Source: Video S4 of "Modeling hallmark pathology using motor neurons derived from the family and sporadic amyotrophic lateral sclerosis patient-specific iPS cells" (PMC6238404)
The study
The authors make human motor neurons from iPS cells of ALS patients (one with the TDP-43 G298S mutation, two sporadic) and examine TDP-43, neurofilaments and mitochondria in them.

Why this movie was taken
To watch mitochondria and neurofilament in living neurons. ALS iPS cells carry a doxycycline-inducible NFL-EGFP (neurofilament light chain fusion) at the AAVS1 locus, switched on 24 h before imaging; mitochondria are labelled with MitoTracker Orange. Which patient line is filmed is not stated. The printed label reads phase contrast plus mChr, so grey is phase and red should be MitoTracker; no GFP channel is listed, so neurofilament may not be shown separately. Single panel, 40x, scale bar 10 µm. The printed clock runs from 1 s to 18 min 39 s over 101 rounds (about 11 s each); the file has 51 frames, so probably every second round. The methods instead state 5 s intervals for 10 min.

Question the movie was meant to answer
Do mitochondria move along the neurites, and how do they behave at sites of neurofilament accumulation?

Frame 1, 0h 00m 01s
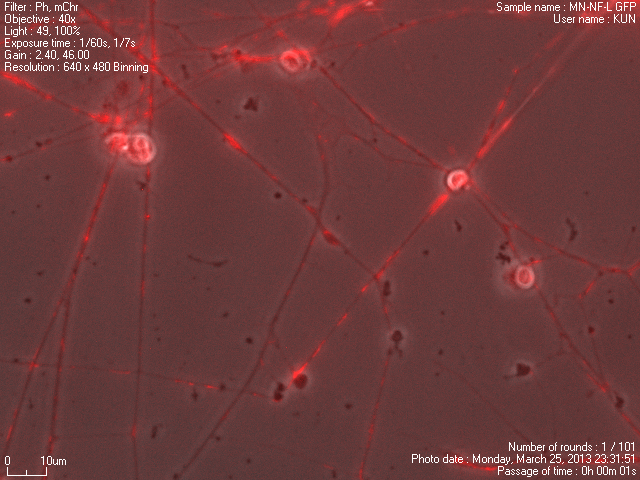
These are human motor neurons grown from an ALS patient's iPS cells, whose long, thin neurites depend on mitochondria delivered from the cell body for ATP and calcium buffering. In neurons generally, kinesin-1 carries mitochondria outward along microtubules and dynein brings them back, with the adaptors Miro and TRAK linking organelle to motor; many mitochondria stay parked at any moment. Neurofilaments share these narrow processes, and the movie asks whether mitochondria still travel, and whether they stall where neurofilament accumulates.

The neurons have already built a crossing network of neurites, some probably bundled, linking rounded, phase-bright bodies that are probably somata, though they look small against the scale bar. Their mitochondria take up MitoTracker, whose loading depends on membrane potential, so they were probably polarized when stained. They lie as separate dots and short rods along the neurites, with denser clusters beside the cell bodies and in swellings. The NFL-EGFP channel of this same field (Video S2) shows that three swellings are neurofilament-rich: one beside the paired cells, the spindle along the diagonal neurite, and a bright bulb just past the point where another neurite crosses it. NFL-EGFP ends at that bulb although a thin strand continues beyond, so the bulb is probably the tip of the NFL-EGFP-filled neurite. All three also hold mitochondria. One frame cannot separate moving from stationary mitochondria.

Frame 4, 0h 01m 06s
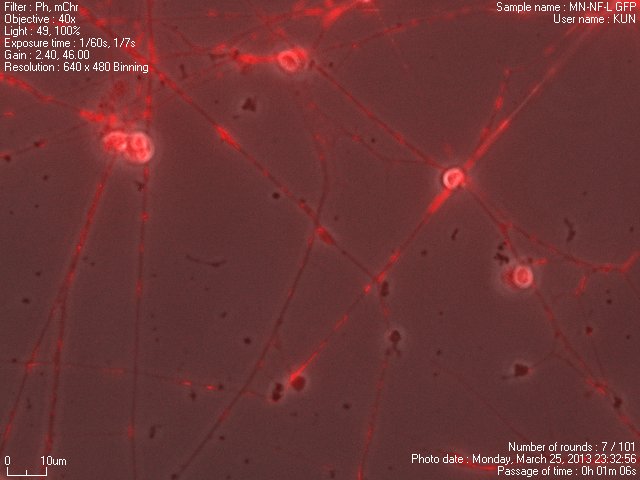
Some mitochondria are travelling while their neighbours stay put. On the long neurite below the paired cell bodies, a bright dot creeps away from them by about 2.5 µm in 65 s, and a second dot further out closes some 3 µm on a stationary mitochondrion and joins it. Mitochondria nearer the cells and further along the same neurite keep their places, as does a bead on the adjacent neurite, so drift or sliding of the whole process cannot explain this. The net rates, roughly 0.04-0.07 µm/s, are well below the 0.3-1 µm/s typical of running mitochondria in other neurons, so the dots may be pausing often or pulling against opposing motors. Outward movement suggests kinesin, but only if this neurite arises from those cells.

The spindle on the diagonal neurite shifts about 2 µm along it toward the upper-left network, and the bulb beyond the crossing about 1 µm the same way. Both are neurofilament-rich in the NFL-EGFP channel (Video S2), and their mitochondria move with them. Here the neurite is probably sliding or under tension, rather than each mitochondrion being transported.

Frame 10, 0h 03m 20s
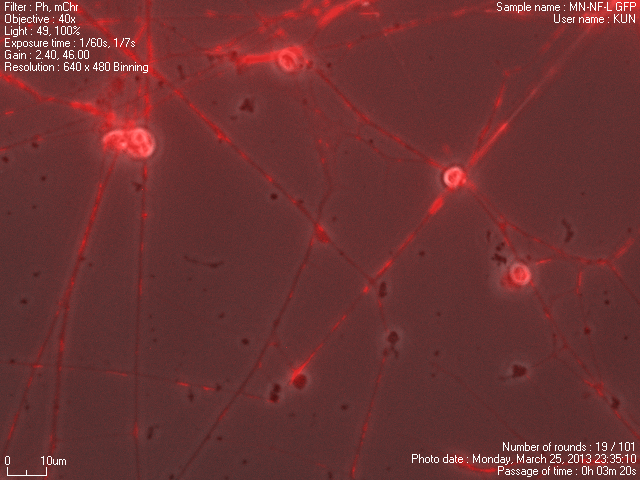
Mitochondria are redistributing inside neurites that stay in place, and one makes a short run. In the thick process leaving the central cell, a long streak of mitochondria that reached the soma contracts into a compact oval, leaving a dimmer gap next to the cell. As it does so, a short piece detaches from its outer end and moves about 5 µm away from the soma between 2:13 and 2:58, its fastest step near 0.2 µm/s, then stops beside other mitochondria. Organelles further along keep their places, so motor-driven transport is the likeliest explanation.

The spindle on the diagonal neurite thins to a narrow streak and shifts another 2 µm toward the upper-left network. Mitochondria within it may have spread, but its NFL-EGFP (Video S2) remains as a swelling, so the varicosity may simply be stretching. The neurofilament-filled bulb beyond the crossing hardly moves.

Many mitochondria are parked: the pair of rods on the fine transverse neurite and the bead below the paired cells barely move. The paired cells shift about 1.5 µm and their long neurites swing sideways, probably under tension, while the right-hand branch point moves about 5 µm toward the neighbouring soma.

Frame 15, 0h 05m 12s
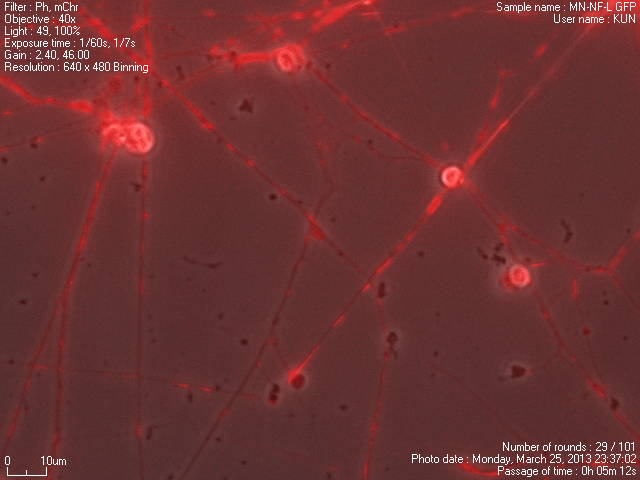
The network is pulling on itself, and much of the mitochondrial displacement here is probably the neurites carrying their contents. Along the diagonal neurite, the thinned spindle slides about 5 µm toward the upper-left network, at roughly 0.04 µm/s, with beads beyond it following, while substrate debris stays put once field drift is removed. Independently motored mitochondria would rarely move in such concert. The neurofilament-rich bulb just past the crossing follows by only about 1.5 µm, so the neurite between spindle and bulb stretches from about 37 to 40 µm. The pull therefore comes from the spindle's side, and the bulb still resists, probably through adhesion to the substrate or to the crossing neurite. Actomyosin tension could drive this, but the force is not visible.

One change is local to a mitochondrion: at about 4:05 a rod on the transverse neurite splits into a short piece that stays and a longer one some 3 µm further on, perhaps fission with transport. The pair of rods beyond it and the bead below the paired cells stay parked. The paired cell bodies shift about 1.5 µm away from their long neurites, and the right-hand branch point moves about 2 µm. The oval cluster beside the central soma stays compact.

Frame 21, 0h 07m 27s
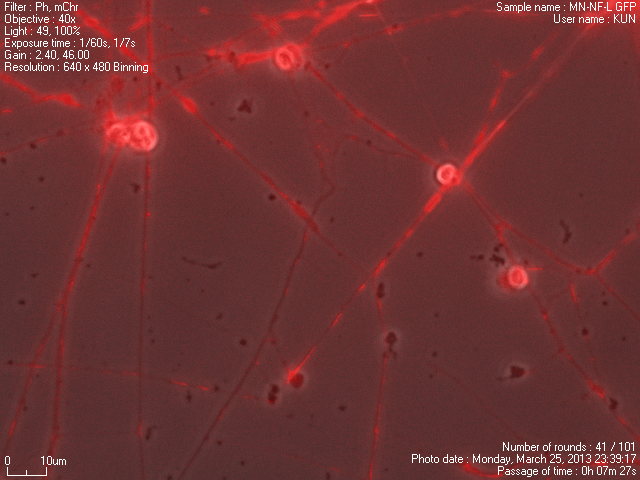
The neurofilament-filled tip of the diagonal neurite lets go and slides back. The bulb, brightest of the NFL-EGFP swellings (Video S2), moves about 6.5 µm toward the upper-left network at roughly 0.05 µm/s and at about 6 min passes the point where the other neurite crosses, which itself hardly shifts. Its mitochondria ride with it, some drawn into a streak along its inner shoulder. The spindle ahead slides about 5 µm, so the stretched segment between them begins to shorten, as expected if the tip's anchorage has yielded to a standing pull. This looks like retraction of the neurite, with the bulb as a retraction bulb.

As it slides, the spindle becomes shorter and broader again, and its NFL-EGFP brightens with it. This weakens my earlier reading that its mitochondria had spread: a varicosity that stretches and relaxes now fits better.

The second neurofilament-rich swelling, left of the paired cells, moves about 4 µm away from them and leaves a dimmer stretch behind. The right-hand branch point shifts about 3 µm toward the neighbouring soma, while two fine strands beyond it draw together, as in zippering. The transverse rods stay parked, while the bead below the paired cells shifts about 1 µm sideways with its neurite.

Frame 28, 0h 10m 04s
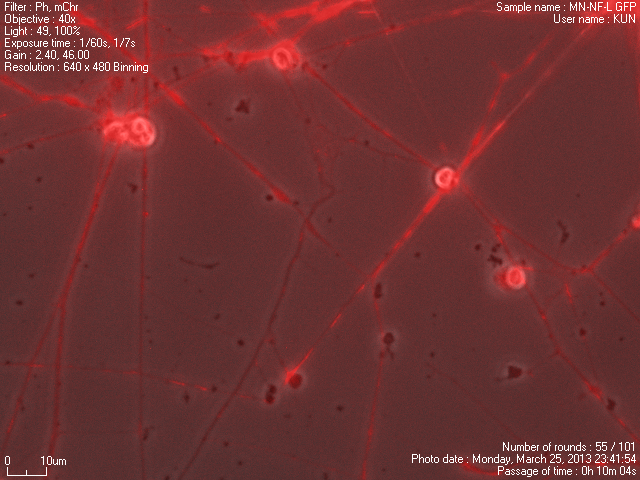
The diagonal neurite is still retracting toward the upper-left network, and its neurofilament-filled bulb has now pulled clear of the crossing. The bulb slides roughly 6 µm at about 0.04 µm/s, leaving a thin, dim strand behind it that carries no visible NFL-EGFP (Video S2), while the crossing hardly moves. Mitochondria that lay on its inner shoulder now form a separate spindle a few micrometres ahead. The first spindle shifts only about 3 µm, so the segment shortens as stored stretch is released; actomyosin contraction could contribute.

Beside the central soma, the gap between cell and oval cluster fills in and the signal becomes a longer streak. The individual mitochondria further along stay at their positions, while dye in the soma and between them increases, so MitoTracker spreading into the cytosol is likelier than mitochondria moving. On the vertical neurite below the paired cells several mitochondria fade almost to background while phase detail stays sharp, which could mean depolarization with dye loss.

The right-hand branch point moves about 1 µm more, and the two strands beyond it have merged into one, as in axon zippering, whose vertices move at about 1 µm/min in other neurons (PMC5478281). A rounded, MitoTracker-bright body is drawn in along that strand. The swelling left of the paired cells returns about 2 µm. The transverse rods and the bead stay parked.

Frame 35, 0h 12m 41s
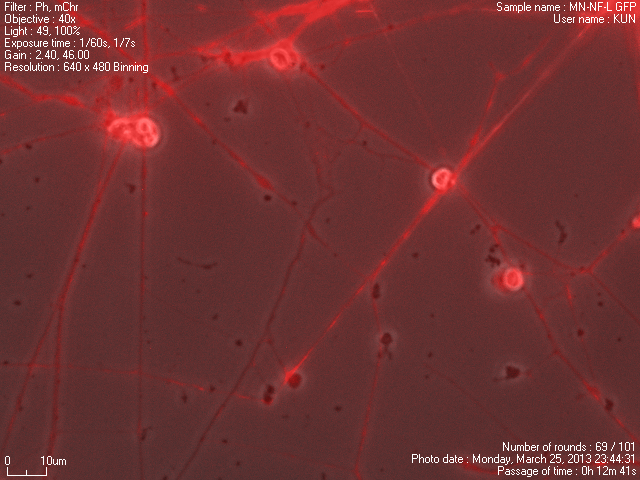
The retraction of the diagonal neurite continues but runs down. Its neurofilament-filled bulb slides a further 5 µm away from the crossing, mostly before about 11 min 56 s at roughly 0.04 µm/s, then nearly stops. The swelling nearer the upper-left network shifts about 3.5 µm, so the stretch between them shortens to about 34 µm, its length at the start of the movie: the extra stretch has been released. A fine strand still seems to link the bulb to the crossing; resistance there, or spent contraction, could explain the slowdown. The bulb stays intact, with its mitochondria inside.

Tension appears closer to balance elsewhere: the paired cell bodies move about 2 µm to one side, while the right-hand branch point and the body that had entered there hold still.

On the neurite leaving the central soma, separate mitochondrial streaks become a more continuous line. Their peaks keep their positions but lose contrast as the signal between them rises, while phase detail stays sharp, so this is probably MitoTracker leaving the mitochondria, as after depolarization, rather than movement or defocus. One mitochondrion on the neurite between the upper and central somata loses more than half its contrast in about a minute at around 12:30. Bleaching alone would not raise the signal between them. The transverse rods remain parked.

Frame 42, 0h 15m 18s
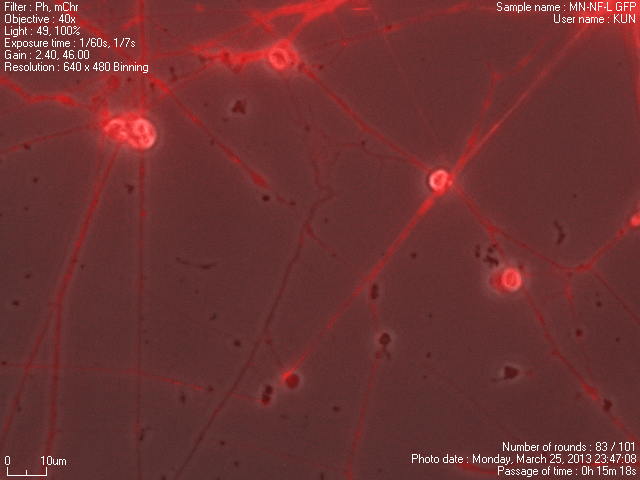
The neurite network has moved close to mechanical balance, with only a slow residual pull on the diagonal neurite. Relative to debris, its neurofilament-filled bulb creeps about 1 µm further from the crossing, averaging just under 0.01 µm/s, well below its earlier 0.04 µm/s. The swelling nearer the upper-left network shifts about 1 µm the same way, so the stretch between them no longer shortens. The fine strand trailing toward the crossing remains faintly visible; spent contraction or resistance from adhesions could both slow the slide.

Mitochondria give no clear sign of long-range transport: the bead below the paired cells and the transverse rods stay parked, though the rods are fading. The central soma's neurite loses its bright outer streak: the mitochondria there keep their positions but lose contrast, and the process on the soma's opposite side also looks fainter. Phase detail stays equally sharp, so a focus change is unlikely. With dye now lower between the mitochondria too, loss of dye after depolarization and bleaching could both contribute. Mitochondria without membrane potential make little ATP, which might itself help to stop transport, though this is a guess.

The right-hand branch point still shifts about 1 µm and the lower free neurite swings about 2 µm, so some tension persists.

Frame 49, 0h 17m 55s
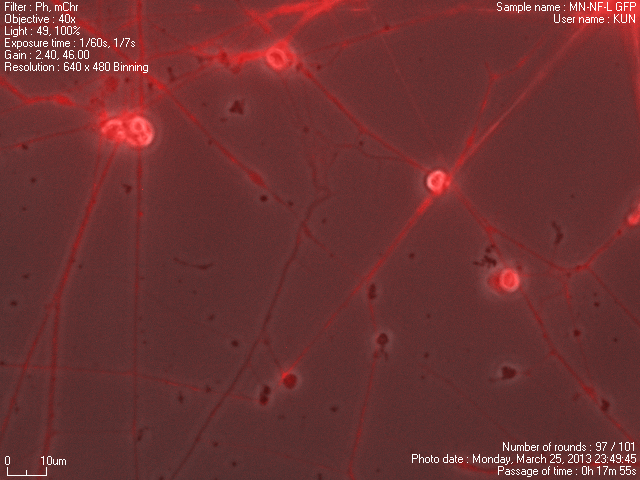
The neurite network has nearly reached mechanical balance. Relative to debris, the neurofilament-filled bulb on the diagonal neurite moves less than 0.5 µm, averaging about 0.002 µm/s, several times slower than in the previous interval, while the spindle ahead creeps just under 1 µm. The bulb keeps its shape, and the trailing strand still appears to reach the crossing. This decay fits a pull running down against elastic resistance or adhesions, though the frames cannot separate these.

The right-hand branch point and the swelling left of the paired cells now hold still. Small movements of about 1 µm in the lower free neurite and the body at the end of the right-hand neurite suggest a little residual tension.

With the processes quiet, slow mitochondrial travel should be easier to see, yet the bead below the paired cells and the transverse rods stay parked, and no clear run appears, unlike the short runs of the first few minutes. MitoTracker contrast is now low, so faint or fast organelles could still be missed, and mitochondria that have lost their dye cannot be followed. The neurofilament-rich swellings (NFL-EGFP, Video S2) keep their mitochondrial signal beside the neurofilament, with none seen leaving.

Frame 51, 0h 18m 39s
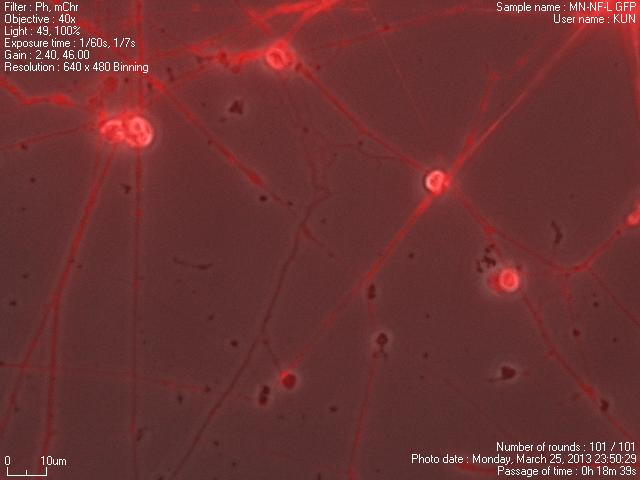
The neurite network has come to rest, within what these frames resolve. Relative to nearby debris, the neurofilament-filled bulb on the diagonal neurite shows no measurable slide over the last 44 s, and the branch points and cell bodies also hold their positions. The pull has therefore either run down or been balanced by elastic resistance and adhesions. The bulb ends about 22 µm from where it began, still the end of the NFL-EGFP-filled neurite (Video S2) and still holding mitochondrial signal.

The bead below the paired cells and the faint transverse rods stay parked, and no mitochondrion makes a clear run along a neurite that is now still. Overall, a few mitochondria moved independently in the first four minutes; after that, they were stationary or carried by sliding, stretching neurites, while MitoTracker lost its punctate pattern. That does not establish an ALS transport defect: many axonal mitochondria are stationary in healthy neurons, sampling is sparse and there is no control here. At the neurofilament-rich swellings, mitochondria sat beside the neurofilament and travelled with it, but co-residence does not show that neurofilament trapped them.

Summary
Motor neurons supply long neurites with mitochondria by motor transport along microtubules, while the neurites themselves bear tension. In the first four minutes a few mitochondria move independently, including a 5 µm outward run near 0.2 µm/s on the central soma's neurite (2:13 to 2:58), while many others stay parked. After that, tension and sliding dominate. The NFL-EGFP channel of the same field (Video S2) shows that the far swelling on the diagonal neurite is a neurofilament-filled bulb at the end of its NFL-EGFP signal. The part nearer the upper-left network moves first, stretching the segment between spindle and bulb from about 34 to 40 µm by 5:12. The bulb then gives way, passes the crossing neurite at about 6 min and slides at up to 0.05 µm/s, covering about 22 µm in all and ending about 18 µm beyond the crossing, with the segment back to its starting length. The slide decays after 12 min and is undetectable over the final 44 s. This is probably neurite retraction; actomyosin contraction is a likely but unseen cause. Meanwhile MitoTracker spreads from discrete mitochondria into the cytosol.

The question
Mitochondria do move along neurites, but clear independent runs are few and confined to the first four minutes; later displacements are shared by whole processes and look like passive carriage. Fading MitoTracker contrast makes late absence of movement weak evidence, and fast runs could be missed at this sampling. At the neurofilament-rich spindle, bulb and swelling beside the paired cells, mitochondria lie beside the neurofilament and are carried with it. One group separates from the bulb's inner side between about 4 and 10 min, so they are not all fixed there. Whether neurofilament traps mitochondria is not shown: no organelle is seen arriving and stopping. Without a control, no ALS defect can be inferred.

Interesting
1. The neurofilament-filled bulb retracts past a nearly fixed crossing, trailing a thin strand without visible NFL-EGFP (5:12 to 12:41). Movement and neurofilament content are certain, retraction is likely, and the cause is unknown. The labels of the companion recordings show 3 s NFL-EGFP exposures, and focused blue light alone makes neurites retract in a neuroblastoma line (PMC6890775), so light stress is a serious alternative to an ALS effect. Filming without NFL-EGFP excitation, lower light doses and myosin inhibition would separate these.

2. MitoTracker changes from discrete dots and rods to smoother, fainter lines while dye in two isolated somata rises. Phase detail stays sharp, mitochondria keep their positions as they fade, and neurites fade at different times, from about 5 min below the paired cells to after 12 min elsewhere. Depolarization with dye release fits better than defocus or bleaching alone; light-excited TMRM can itself generate the oxidants that depolarize mitochondria in heart cells (PMC9146742). Confidence is moderate. Compare light doses using a matrix-targeted fluorescent protein and TMRM.

3. The right-hand Y-junction moves about 7 µm toward the neighbouring soma between 1:06 and 10:04, then nearly holds, while two strands beyond it merge into one. This resembles axon zippering, which sets adhesion against tension and advances at about 1 µm/min in cultured olfactory axons (PMC5478281). Membrane labelling and NCAM or L1 blocking would test it.

